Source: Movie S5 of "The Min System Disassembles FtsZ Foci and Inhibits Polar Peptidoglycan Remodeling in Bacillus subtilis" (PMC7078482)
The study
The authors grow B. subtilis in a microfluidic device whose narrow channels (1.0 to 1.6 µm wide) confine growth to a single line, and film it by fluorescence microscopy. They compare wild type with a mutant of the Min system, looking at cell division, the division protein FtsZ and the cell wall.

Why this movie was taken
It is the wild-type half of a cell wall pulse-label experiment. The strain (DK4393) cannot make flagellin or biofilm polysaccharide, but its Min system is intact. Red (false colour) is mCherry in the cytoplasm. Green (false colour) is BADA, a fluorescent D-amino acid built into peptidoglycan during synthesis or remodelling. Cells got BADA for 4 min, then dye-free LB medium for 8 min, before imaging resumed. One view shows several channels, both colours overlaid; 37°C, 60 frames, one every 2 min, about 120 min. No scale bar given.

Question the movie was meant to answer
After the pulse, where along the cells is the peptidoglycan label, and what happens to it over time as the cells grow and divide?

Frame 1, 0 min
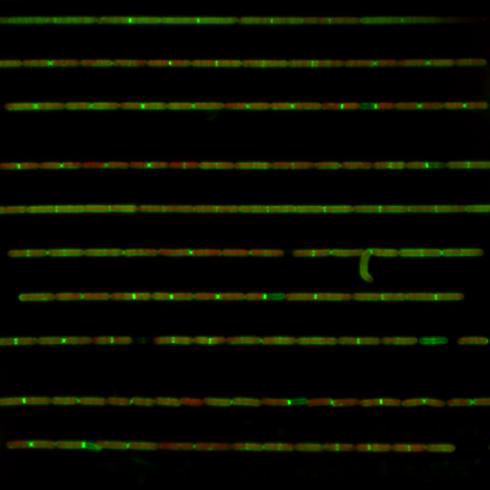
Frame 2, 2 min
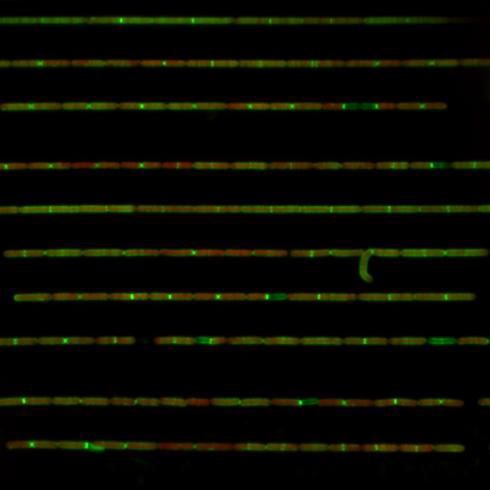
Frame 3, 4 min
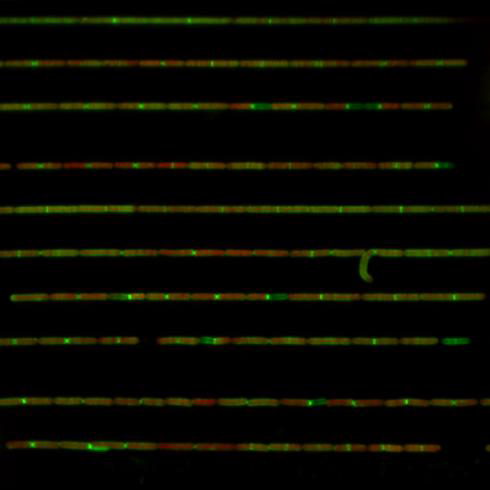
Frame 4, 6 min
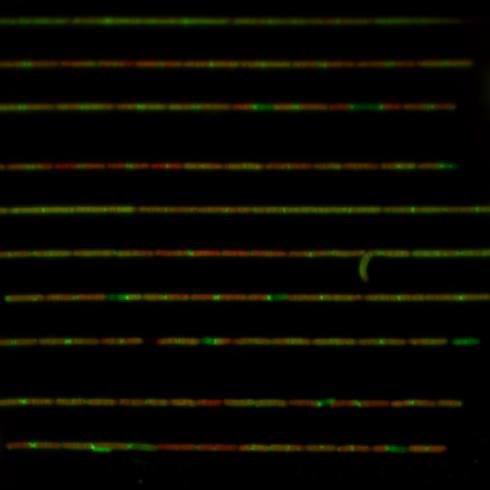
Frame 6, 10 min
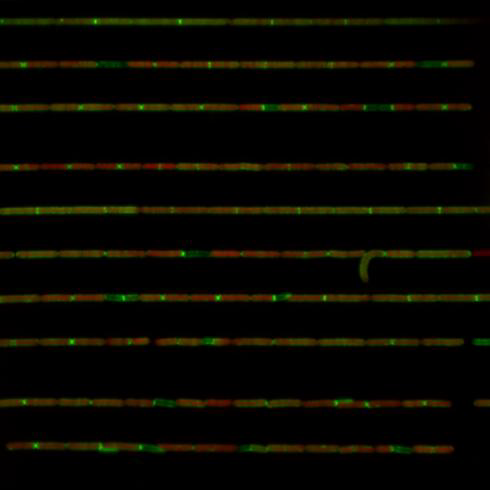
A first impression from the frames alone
An early wave of probable lysis repeatedly takes one sister beside a freshly built septum. Many compartments lose mCherry within about 20 min of the start, after which clear losses become rare. Most of the early ones border a bright pulse-labelled septum whose opposite sister stays full, so the cross-wall was already closed. The labelled walls remain as shells. The background does not predict this. Faulty hydrolysis at one face of a maturing septum, prophage endolysin, illumination or handling during the dye pulse and wash could each cause it. The bias toward new septa may be partly trivial, because many compartments had a labelled septum nearby. According to the earlier summary, the labelled minD movie shows no comparable wave, which argues against BADA acting alone.

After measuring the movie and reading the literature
Early burst of cell lysis after dye labelling
In one movie, about one in six wild-type cell compartments emptied soon after a dye pulse and left labelled wall shells, but no more often beside new cross-walls than expected, because nearly every compartment touches one.

In one movie of wild-type B. subtilis chains filmed after a BADA pulse, 26 to 29 of 155 to 158 compartments, in the eight channels that could be read, lost their cytoplasmic mCherry by frame 11. In five tracked cases the signal fell to about a tenth of the channel median between consecutive frames, the sister behind the septum was unchanged, and the labelled wall stayed and then shortened. That looks like lysis with loss of turgor; no integrity dye was used, so lysis is inferred. Six or seven compartments were already empty at frame 1. A smaller group followed at frames 22-23.

The septum bias is not supported as biology. All 29 lost compartments touch a labelled septum, but so do 121 of 129 survivors, because almost every cell was dividing. That test is close to its ceiling, so I also compared septum brightness, which does not differ (p=0.21). One of five cut-offs did give p=0.017, against my reading; stricter ones did not. Loss of just one sister occurred in 17 pairs where chance predicts about 20. The septum insulates the sister; there is no sign that it causes the loss. Lost compartments tend to be neighbours, but within channels this is p=0.07.

The trigger is untested. Labelling used 1 mM BADA with under 2% DMSO, a pumped wash, and imaging at 3 h, and the authors mention adaptation to illumination. Stress from these steps is my leading account, at about 55%. Against it, minD labelled by the same protocol shows no early shell in 14 channels, though the detector finds one at frame 22. There is one labelled field per genotype, so genotype cannot be separated from that run. Losses also happen without BADA: whole cells vanish late in S2, and in one the FtsZ ring dispersed about 4 min earlier. Unlabelled S1 has some early dark gaps (56 and 192 px at frames 1 and 6) that cannot be told from lost cells. Prophage endolysin remains a fair rival: labelled ghost cells and spread to neighbours are published (PMC5589764).

The text I searched does not mention lysis, but Fig. 7D shows one event: a compartment turns black, its flanking BADA bands merge, and a bright lasting track follows. In the movie such shells are a minority of bright late foci. Fig. 1C and Fig. S4 also show BADA and were not opened before the calls ran out. Overall: a real early wave in one field, of untested and probably procedural cause, with a septum bias explained by background.

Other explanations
1. Faulty hydrolysis at a maturing septum (about 8%). For: 29/29 lost compartments touch a labelled septum, and one of five contrast cut-offs gives p=0.017. Against: 121/129 survivors touch one too; contrast does not differ (p=0.21); one-sister loss is not in excess (p=0.93); both-lost pairs are 5 across old junctions and 3 across septa. The adjacency test is near ceiling, so a modest effect is not excluded.
2. Prophage (PBSX/SPbeta) endolysin spreading to neighbours (about 18%). For: strains derive from ancestral 3610, presumed to carry these prophages (established knowledge); lost compartments tend to be adjacent (p=0.022 global, 0.07 within channel, merged table; 0.002 and 0.013, finer table); local spread is published (PMC5589764). Against: early victims are not longer (21 v 23 px, p=0.08). A late loss (channel 3, frame 60) did hit a bright long cell. Untested: prophage-free strain.
3. Phototoxicity of GFP-filter excitation (about 10%). For: violet/blue light harms B. subtilis. Against: that study mainly saw growth arrest, while survivors here keep expanding in the kymographs, and the wave fades while imaging continues. Losses present at frame 1 preceded resumed imaging, though light before the pulse is unknown. Untested.
4. Artefact (under 3%): bleaching, focus, drift, cells leaving the plane.
Remainder: unknown, including channel dimensions or local pressure.

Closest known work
PMC5589764 (opened, keyword passages) is nearest: B. subtilis cells expressing the PBSX holin-endolysin lose their contents while D-amino-acid-labelled walls persist as ghosts, and dying cells trigger neighbours. Same: labelled shells, local grouping. Differs: driven induction or DNA damage, agarose pads, no septum statistics. PMC7193368 (opened, passages): violet/blue light arrests growth and shrinks some cells; no one-frame emptying of single chain compartments described in what I read. PMC6760813 (abstract only): S. aureus clpX cells split septa prematurely and lyse; a septum-linked cause that my counts do not support here. PMC7078482 (source, opened): one uncommented event in Fig. 7D. Left as new: only the timing and frequency (26-29 of 155-158 in one field) after a BADA pulse in wild type, with the null result for septa.

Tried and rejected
Septum enrichment at five contrast cut-offs: one p=0.017, one p=0.075, three clearly null; uncorrected. Sister co-loss excess: p=0.011 in the finer table, p=0.30 after merging three doubtful septa, so not claimed. Neighbour spread: p=0.022 global but 0.07 within channel, suggestive only. Length of victims: 21 v 23 px, p=0.08, not claimed. Shells as the dominant late BADA foci: rejected, 2 of top 10. The detector misses shells below 8 px, depends on red contrast, and counts gaps near channel ends, so late totals are approximate. The table was scored by one reader, unblinded, with several weak boundaries.

